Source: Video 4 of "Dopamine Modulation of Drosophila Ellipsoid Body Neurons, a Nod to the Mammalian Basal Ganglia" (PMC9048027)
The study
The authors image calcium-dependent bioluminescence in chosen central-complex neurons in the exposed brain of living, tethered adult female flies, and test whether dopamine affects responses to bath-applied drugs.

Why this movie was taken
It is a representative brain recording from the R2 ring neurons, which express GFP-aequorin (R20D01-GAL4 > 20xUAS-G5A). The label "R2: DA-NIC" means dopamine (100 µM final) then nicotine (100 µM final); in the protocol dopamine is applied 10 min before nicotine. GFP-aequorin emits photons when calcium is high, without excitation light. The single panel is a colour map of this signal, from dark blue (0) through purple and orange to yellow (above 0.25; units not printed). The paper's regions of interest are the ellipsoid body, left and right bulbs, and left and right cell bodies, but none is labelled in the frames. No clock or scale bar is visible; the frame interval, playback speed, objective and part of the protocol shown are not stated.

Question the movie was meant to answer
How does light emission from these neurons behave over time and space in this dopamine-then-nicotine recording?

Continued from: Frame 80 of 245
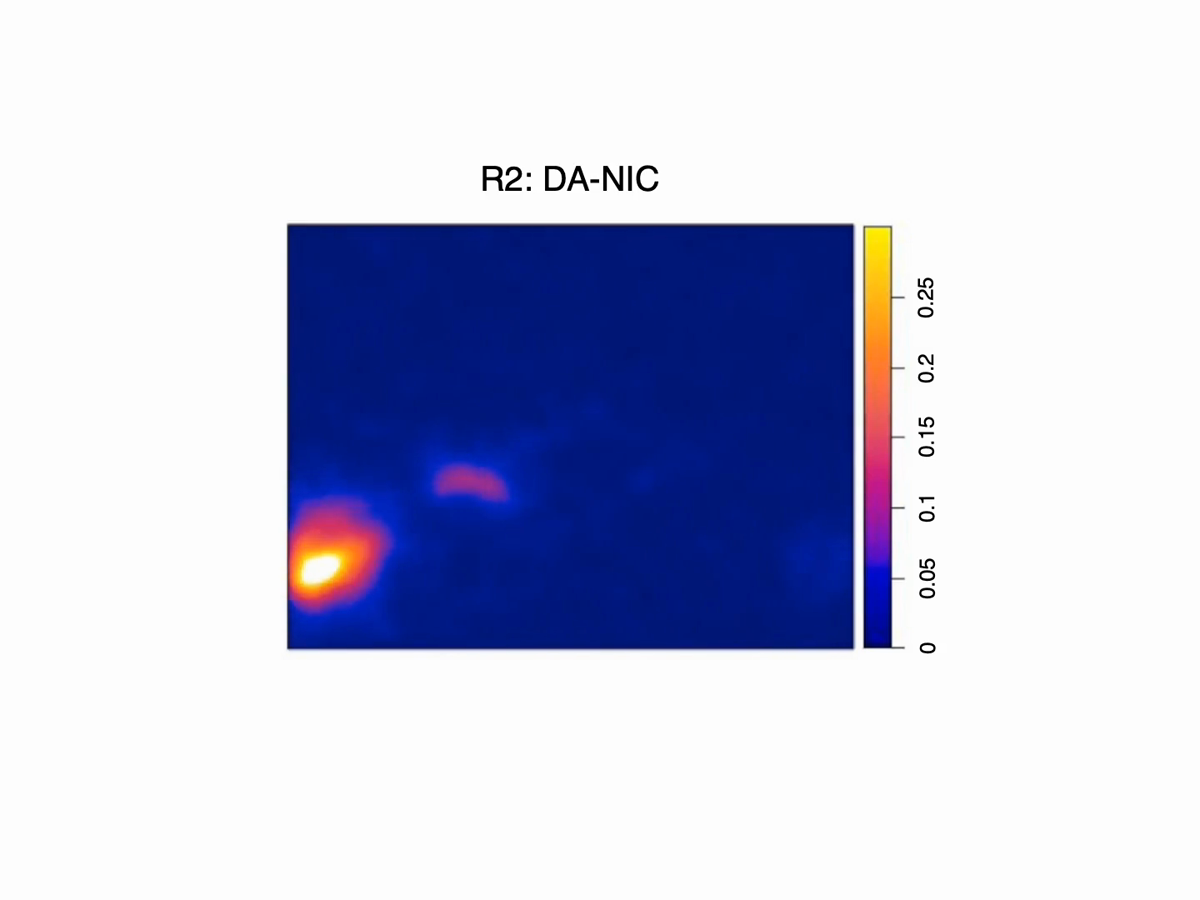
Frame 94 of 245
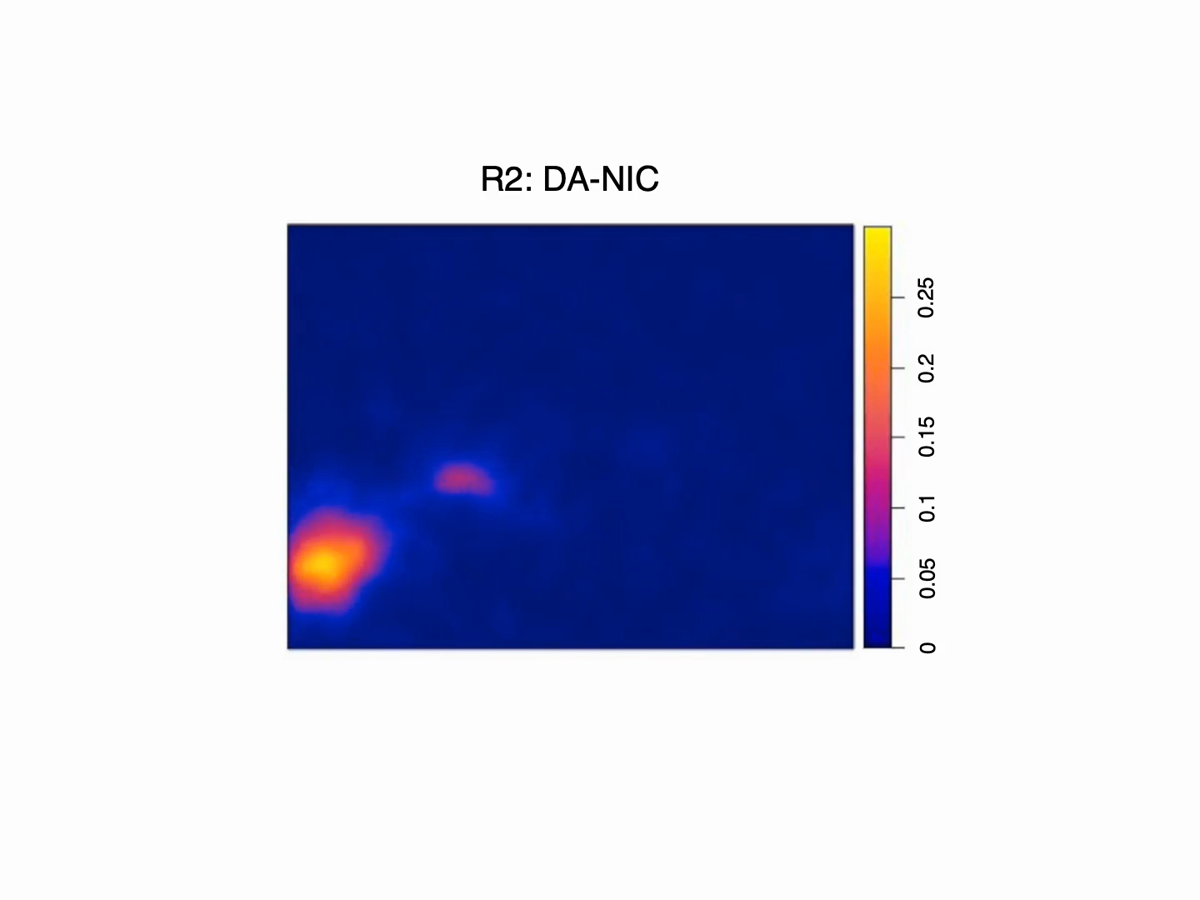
R2 somata pass from plateau into decline, the last compartment of the response to do so. In the presumed cell-body cluster, the off-scale core shrinks and disappears, leaving a peak near 0.25–0.27, so its fall is no longer hidden by saturation. The plateau I described was therefore short. Calcium pumping and exchange probably now outpace entry or store release as nicotinic receptors desensitize. Aequorin's steep calcium dependence means a modest calcium drop could produce this dimming.

The brightest somata lose the most light and the cluster's dim upper fringe retreats, while the part facing the bulb stays near 0.2. Since the strongest emitters spend reporter fastest, depletion could explain the core's loss, but it fits the weak fringe less well. The presumed bulb holds near 0.1 but shortens, mainly from its ring-facing end, suggesting that only some dendrites keep calcium raised. The opposite cluster sinks into background, and the ring stays silent.

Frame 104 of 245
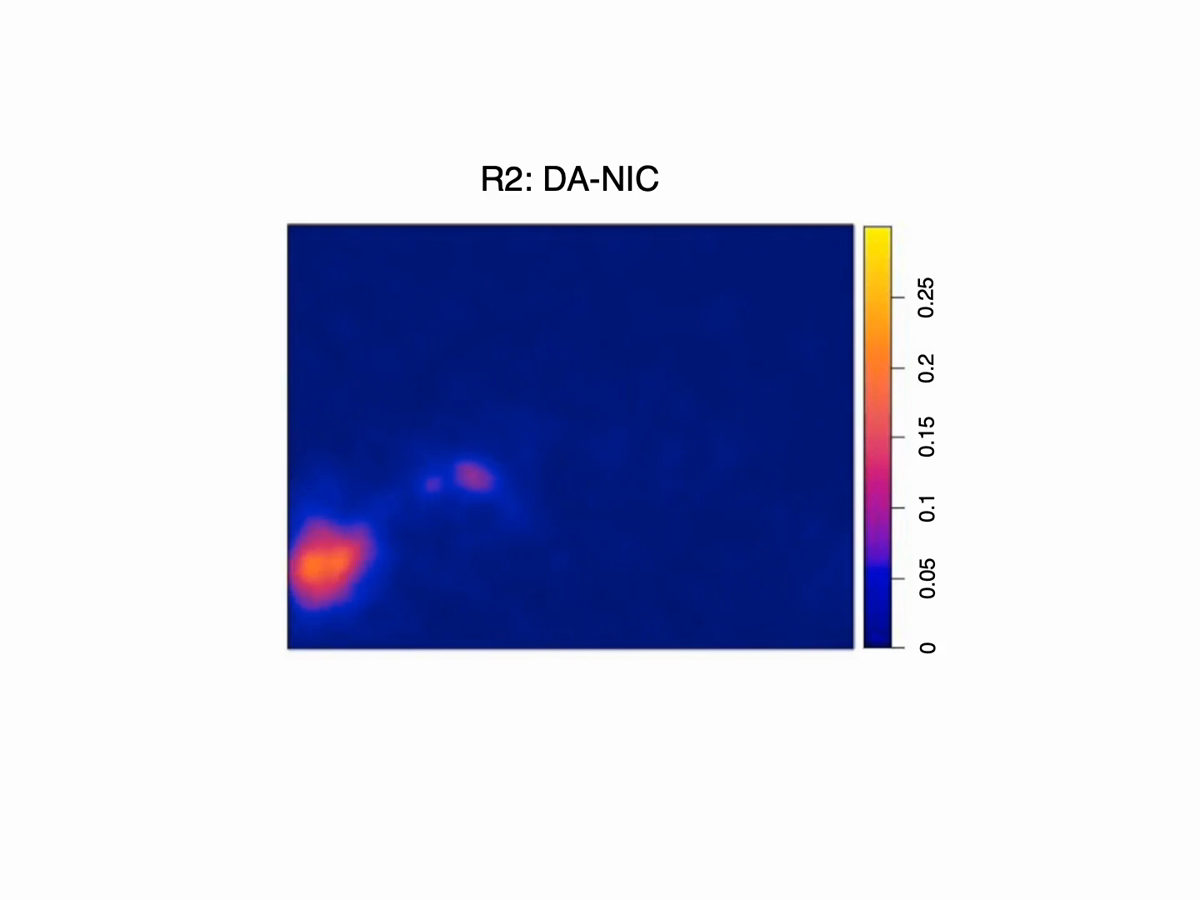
R2 somata continue to lose their calcium signal, with the presumed cell-body cluster falling from a peak near 0.27 to about 0.2 and contracting around its edge. Its hot core flattens into a broader plateau of similar emission, so the somata now differ less from one another. Clearance probably still outpaces entry or store release. Depletion in the strongest emitters could flatten the core too, but the shrinking edge, where less reporter was spent, suggests that calcium itself is falling.

The presumed bulb dims to just under 0.1 and breaks up into a compact ring-facing patch and a tiny spot near 0.06 toward the cluster. This survival of the ring-facing part means the retreat from that end I noted earlier was not a lasting trend. Small groups of dendrites, or a neurite in the case of the spot, may still hold raised calcium, but at so few photons sampling noise could create the split. The ellipsoid body and opposite cluster show no new response.

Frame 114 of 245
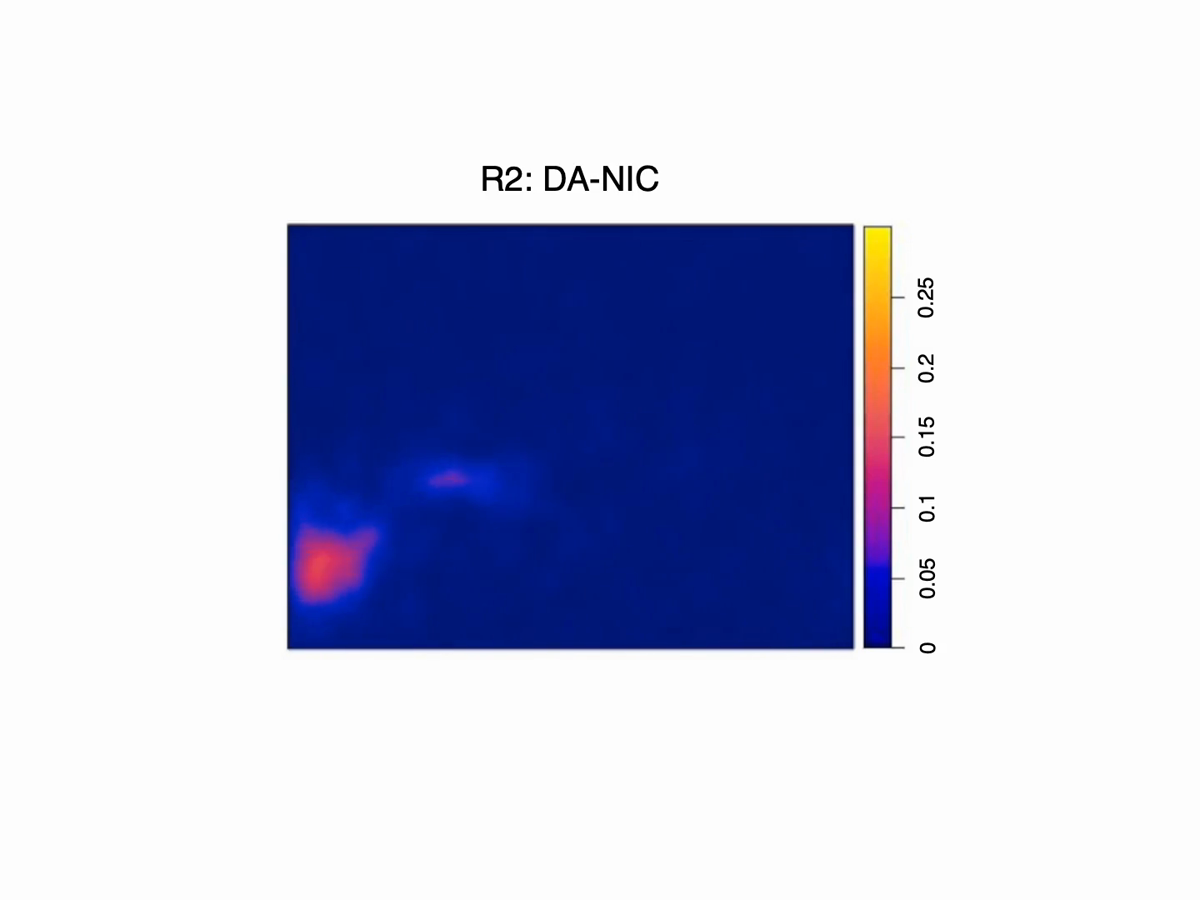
R2 neurons keep winding down in both remaining compartments. In the presumed cell-body cluster, emission falls in two steps, from about 0.2 to near 0.15, and the lower margin and the side away from the brain's midline draw in. Clearance probably still exceeds calcium entry, although spent aequorin could add to the dimming. A small corner facing the bulb stays at about 0.1 as the rest recedes. It may be a subset of somata recovering more slowly, or the start of the neurite bundle leaving them, but the gap to the bulb stays below 0.05.

The presumed bulb briefly appears as one continuous bar near 0.1, then shrinks to a sliver at about 0.07. The two-part split I described therefore did not last and was probably photon sampling rather than separate groups of dendrites. Weakening cholinergic drive or receptor desensitization could explain the bulb's decline. The ellipsoid body axons and opposite cluster remain at background.

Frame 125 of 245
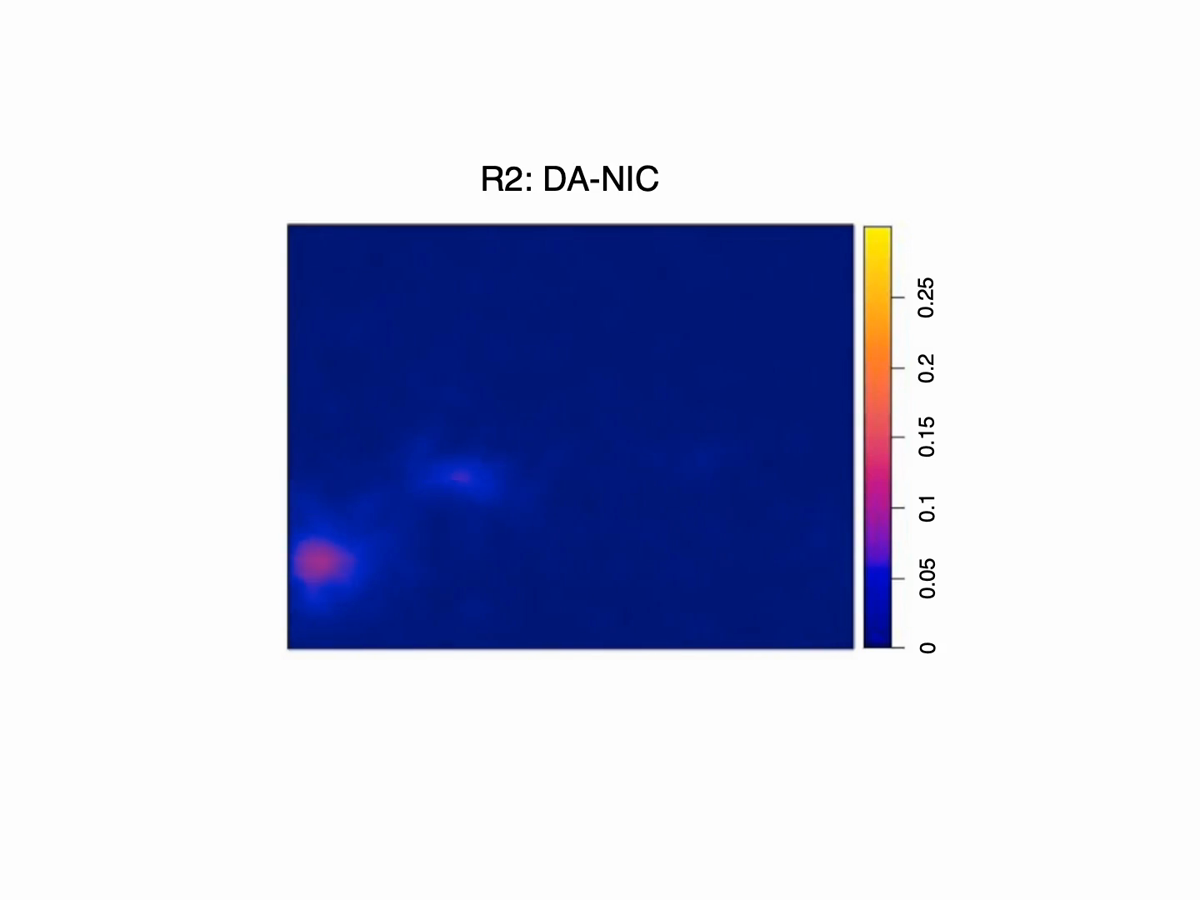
R2 somata move further toward rest in a steady, stepwise decline. The presumed cell-body cluster dims in each successive image, from about 0.15 through 0.14 and 0.13 to about 0.1, as its bright area shrinks to less than half. Pumps and exchangers probably clear calcium faster than the remaining entry or store release supplies it. Because aequorin light rises steeply with calcium, a small further decrease could cause this loss, though dwindling charged reporter would also lower it.

The corner facing the bulb outlasts much of the decline but is gone by the end. Those somata, or the neurites leaving them, therefore recovered only slightly later, and no signal above 0.05 ever bridged to the bulb.

The presumed bulb shows no clear trend: its spot of 0.06–0.07 shifts, doubles and becomes single again, as expected from few photons over weak residual dendritic calcium. The ellipsoid body axons and opposite cluster stay near background.

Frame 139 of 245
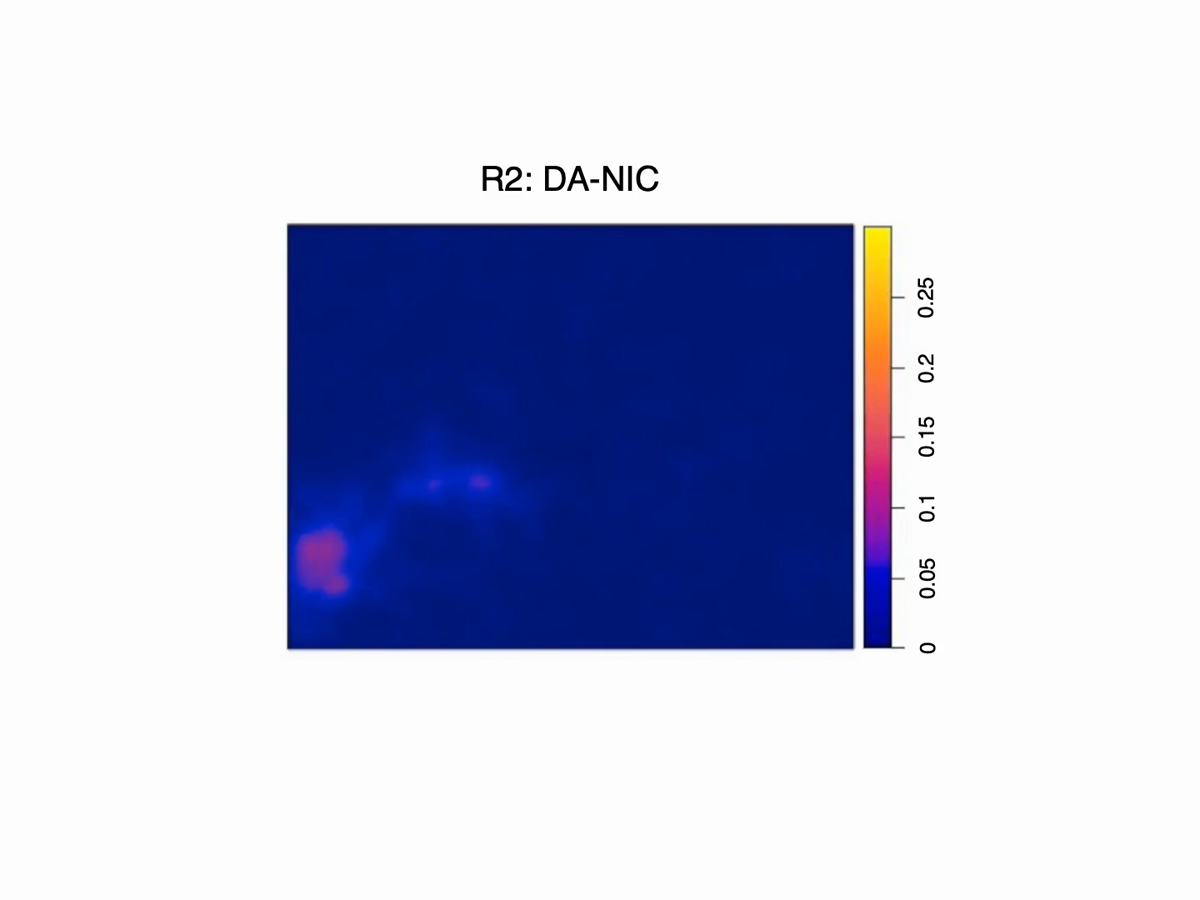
R2 somata still hold raised calcium, and their slide toward rest has become uneven. The presumed cell-body cluster rebounds from about 0.1 to near 0.14, with the corner facing the bulb lit again, then falls back to about 0.09 as two merged lobes. The peak swings more than the cluster's total light, which changes by only about a sixth, so photon sampling probably contributes, alongside possible small fluctuations in calcium entry and clearance. The rebound also shows that the somata still contain charged aequorin, so depletion alone cannot explain the last dimming step.

A faint band, still below 0.05, now runs from the cluster toward the bulb. It lies where the neurites joining somata to bulb would be expected, so it may report weak calcium there, although scattered light could contribute. The presumed bulb stays at about 0.06 while its spot shifts and splits, again with no clear trend. The ellipsoid body axons and opposite cluster remain silent.

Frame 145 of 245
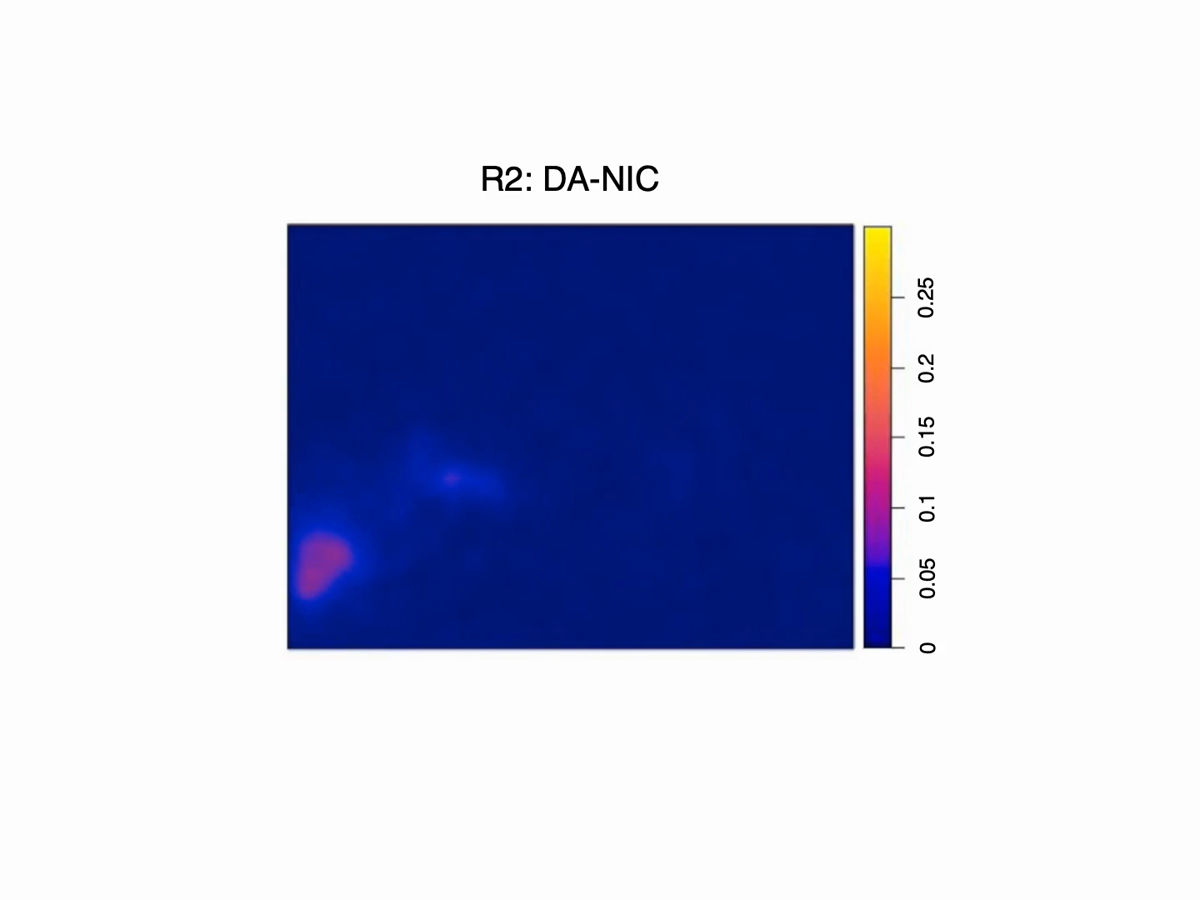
R2 somata hold a low, nearly steady calcium elevation, so the rapid recovery has given way to a slow tail. The presumed cell-body cluster stays at about 0.1 while its lit area reshapes from two lobes to a slanted patch with its tip toward the bulb, then to a compact wedge. Such changes at constant peak are probably photon sampling across the same somata, so the two lobes I noted need not be separate groups of cells. To keep emitting, the cells must retain some charged aequorin and probably a small residual calcium entry, perhaps through nicotinic receptors that have not fully desensitized, nearly matched by clearance.

The presumed bulb drops to one spot near 0.06 within a dimmer bar, at the limit of what can be called dendritic calcium. The faint band toward it largely fades, which weakens the neurite reading. The ellipsoid body axons and opposite cluster show no renewed response.

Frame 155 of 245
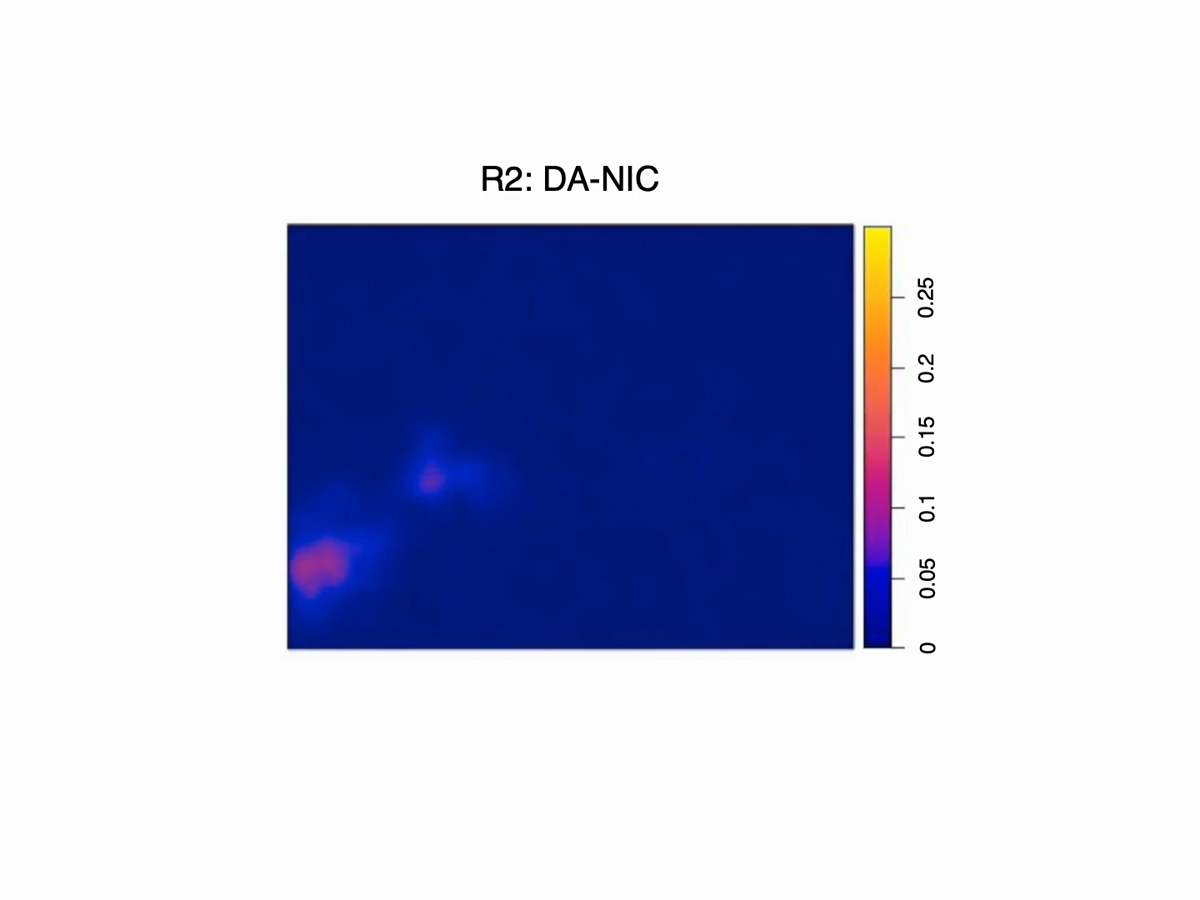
R2 neurons stay in the slow tail, with calcium still modestly raised in the presumed cell-body cluster and no sign of a second response. The cluster holds at about 0.1 while its lit area first broadens, then contracts, and its brightest part settles toward the lateral edge. Because the peak barely changes, these reshapings probably reflect sparse photons from the same somata, with residual entry or store release still nearly matching clearance and some charged aequorin remaining.

The presumed bulb stops dimming: its spot moves to the cluster-facing end of the bar, enlarges slightly and reaches about 0.07–0.08. A small group of dendrites may have gained calcium, but this is within its earlier fluctuations. The bulb therefore has not simply run out of reporter. A faint extension from the cluster toward the bulb returns below 0.05, at the expected neurite position, though scattered light remains possible. The ellipsoid body axons and opposite cluster stay silent.

